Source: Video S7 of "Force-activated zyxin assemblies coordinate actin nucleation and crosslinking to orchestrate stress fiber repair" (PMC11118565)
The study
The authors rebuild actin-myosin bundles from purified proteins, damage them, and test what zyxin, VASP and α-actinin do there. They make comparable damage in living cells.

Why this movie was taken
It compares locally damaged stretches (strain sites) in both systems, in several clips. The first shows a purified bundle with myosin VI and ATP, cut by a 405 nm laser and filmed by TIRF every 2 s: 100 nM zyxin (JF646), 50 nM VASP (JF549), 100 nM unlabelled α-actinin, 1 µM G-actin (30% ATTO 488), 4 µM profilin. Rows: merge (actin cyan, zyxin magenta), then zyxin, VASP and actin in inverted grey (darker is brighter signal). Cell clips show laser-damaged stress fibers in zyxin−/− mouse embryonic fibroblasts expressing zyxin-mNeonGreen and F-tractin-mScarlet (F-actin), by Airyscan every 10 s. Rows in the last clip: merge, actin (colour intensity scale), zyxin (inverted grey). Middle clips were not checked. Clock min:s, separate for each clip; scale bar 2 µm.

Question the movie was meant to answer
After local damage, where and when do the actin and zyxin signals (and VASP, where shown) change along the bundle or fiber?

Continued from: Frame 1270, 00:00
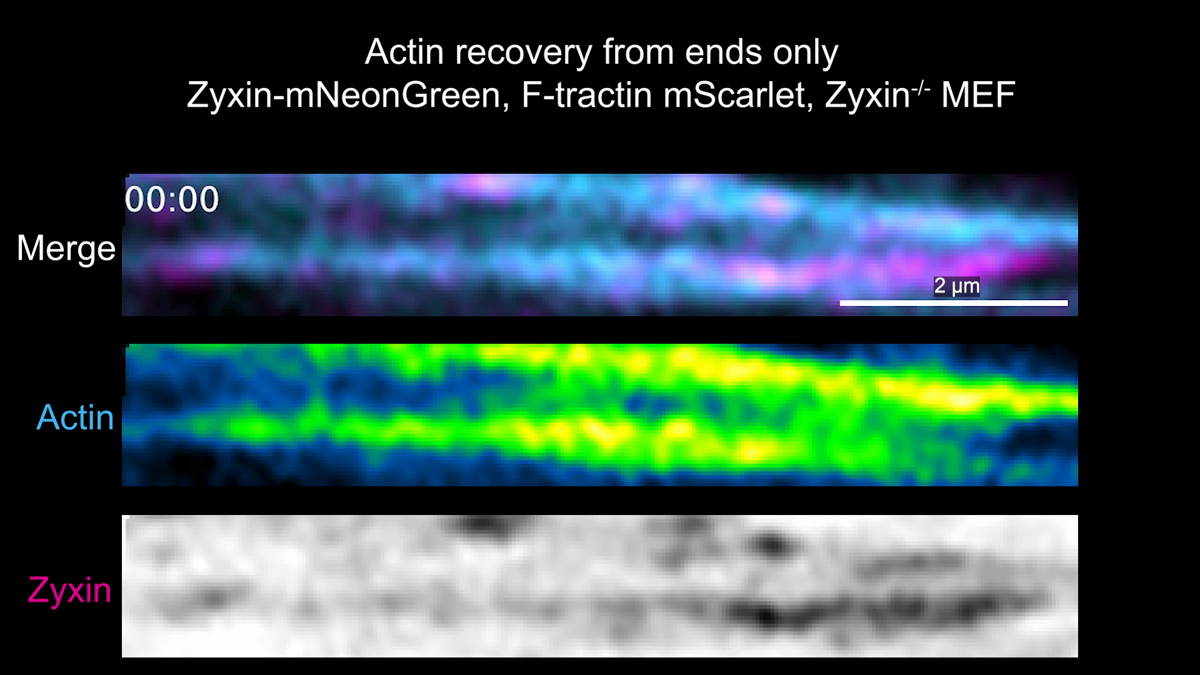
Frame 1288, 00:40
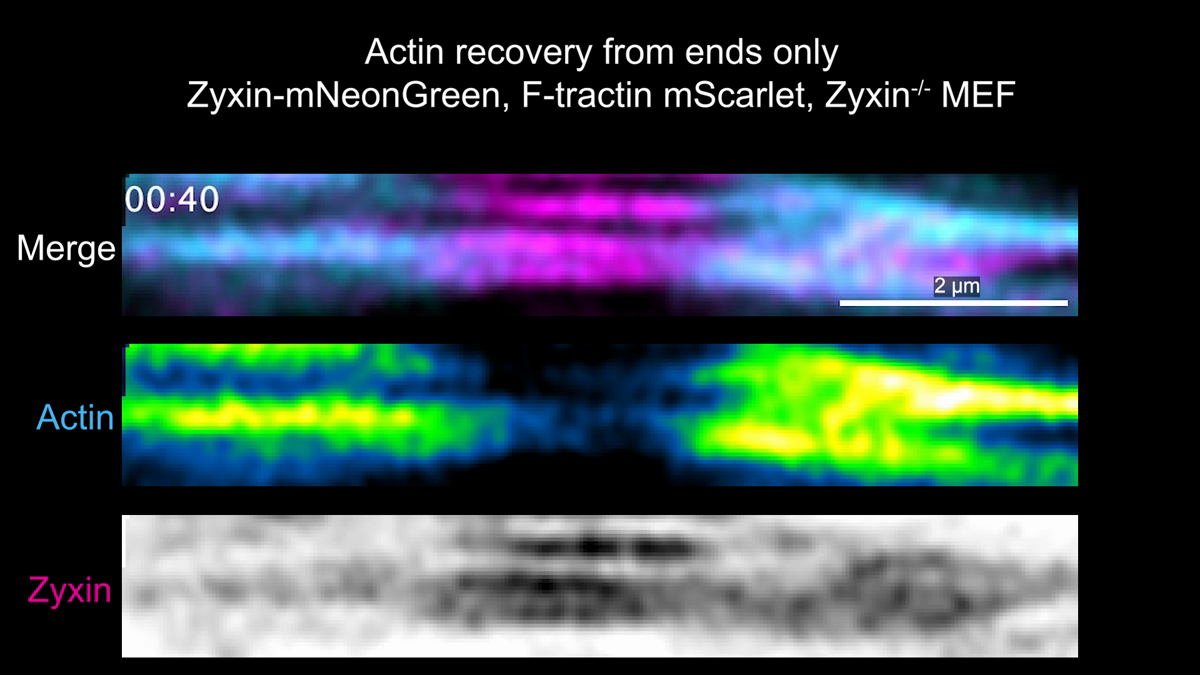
Both strands lose their actin together, then stretch and take up zyxin within about 10 s. By 00:30 F-actin falls to a faint remnant over roughly 1 µm, and nearby zyxin patches fade too, so bleaching probably contributes. Because both strands were hit, this is no clean test of my idea that one could limit the other's stretching.

By 00:40 the actin-poor stretch reaches nearly 2 µm on the lower strand and more on the upper. Almost all the widening comes from the thin-end flank, whose edge retreats about 1 µm, while the edge toward the convergence shifts slightly the same way. Brighter flanks fit myosin II compaction, although label recovery could add.

Zyxin now forms dense parallel bands across both gaps, probably on strained surviving filaments, since only faint actin remains. Near the convergence, its streak becomes diffuse and actin looks curved, as if slack, suggesting lost tension. Actin recovery has not begun, yet zyxin already coats the middle, so if actin returns only at the ends, zyxin's absence cannot explain it.

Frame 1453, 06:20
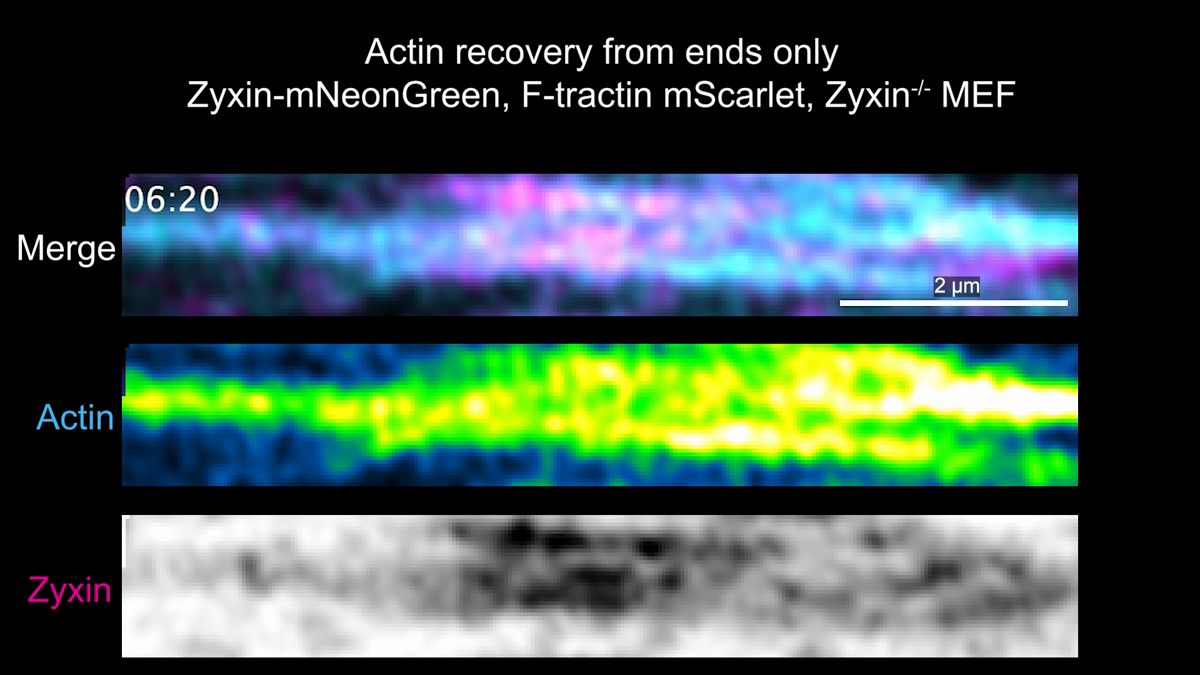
The damaged strands rebuild actin inward from their flanks, and zyxin later starts to loosen its hold. On the lower strand, actin returns fastest at first. By 01:30 it has advanced from both sides, leaving about 1 µm of weak actin mid-gap; by 02:30 only a narrow dim break remains, and by 03:30 the cable is continuous. The upper strand refills mainly from the convergence side, while its thin-end flank fades at first and then regains actin late.

Zyxin was densest in the lagging middle, so its amount alone does not set where actin returns. Usable barbed ends may be more plentiful beside the flanks, where polymerization could extend or flank filaments slide in. A fading bleach boundary could look similar.

Zyxin bands lengthen modestly by 01:30 and hold nearly steady until about 05:00, well after the gap has filled. The lower band then pales into patches by 06:20 while the upper changes little. Zyxin also strengthens near the convergence over minutes. That fits load shifting back to the flanks, though bleaching could contribute. The two strands now blur into one broad actin mesh, perhaps through crosslinking.

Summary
A contractile actin bundle pulls on its own weak points, and zyxin gathers where strained filaments probably survive. Zyxin is known to recruit VASP, which speeds barbed-end growth, and α-actinin, a crosslinker (PMC3749209).

In the purified bundle, zyxin and VASP were dense at 00:04, the first frame after the cut, where no actin could be seen. Actin rose there from about 00:08, neared its flanks by 01:00 and held to 01:34.

The cell fibers repeated this order over minutes. The first thinned slowly until 03:00, was dense with zyxin by 04:10 and regained actin within it from 05:20, but one side was still patchy at 09:00. The second lost actin at 00:30, recoiled by 00:40, was dense with zyxin by 00:50, was spanned by thin actin at 02:50 and plateaued by 05:10. The third recoiled farther at 00:40 and was continuous by 07:50. The "even" fiber lost actin by 01:00, was dense with zyxin by 01:20 and refilled along its length until about 08:00. The "ends only" fiber refilled from its flanks by 03:30. The widening gaps fit myosin II pulling the flanks apart.

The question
The movie answers where and when clearly for zyxin and partly for actin. Zyxin builds up within the actin-poor segment before most actin returns: within one 2 s frame of the purified cut, and about 10–30 s after visible loss in the faster cell clips (second fiber 00:50; "even" 01:20; "ends only" 00:40). Actin follows over one to several minutes: as an island inside the zyxin zone (purified; first cell fiber, 05:20), mid-segment, along the whole gap (even, 04:10), or inward from the flanks (01:30–03:30). VASP, shown only in the purified clip, stays with dense zyxin. Bleaching, focus changes, F-tractin exchange and filament sliding blur actin's origin. Without zyxin- or VASP-free controls here, cause remains inferred; in other cells paxillin reaches strain sites before zyxin and supports some repair without it (PMC3749209).

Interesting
1. Zyxin outlasts actin recovery. It stays dense in the cable of the second and "even" fibers, shrinks by about a third in the purified bundle, and declines modestly in the third fiber (partly through a sudden focus-like step) and late in "ends only", as zyxin strengthens in a flank. In other cells zyxin dissipates quickly as actin repairs (PMC3749209), so load may still be returning here. Low to moderate confidence, given bleaching and saturation. Test: unsaturated imaging with bleach controls, then recut repaired sites and measure recoil.

2. Zyxin does not predict where actin regrows. It was densest in the lagging middle of the "ends only" fiber, and a zyxin-coated neighbour of the "even" fiber recovered little actin. In a companion recording of a purified bundle that ruptured, zyxin spanned the break for tens of seconds with little VASP, and actin did not return. Usable barbed ends or VASP may be limiting. The pattern is fairly secure, its cause a guess. Test: image VASP, label barbed ends and track single actin molecules.

3. Probable focal adhesions lose zyxin after nearby fiber damage (third, "even" and "ends only" clips), perhaps because tension drops; blocking contractility elsewhere drives zyxin and VASP out of adhesions early, over 7–8 min (PMC3767655). Low confidence, since adhesions are unmarked. Test: co-image paxillin and traction force, with matched laser exposure off the fiber.

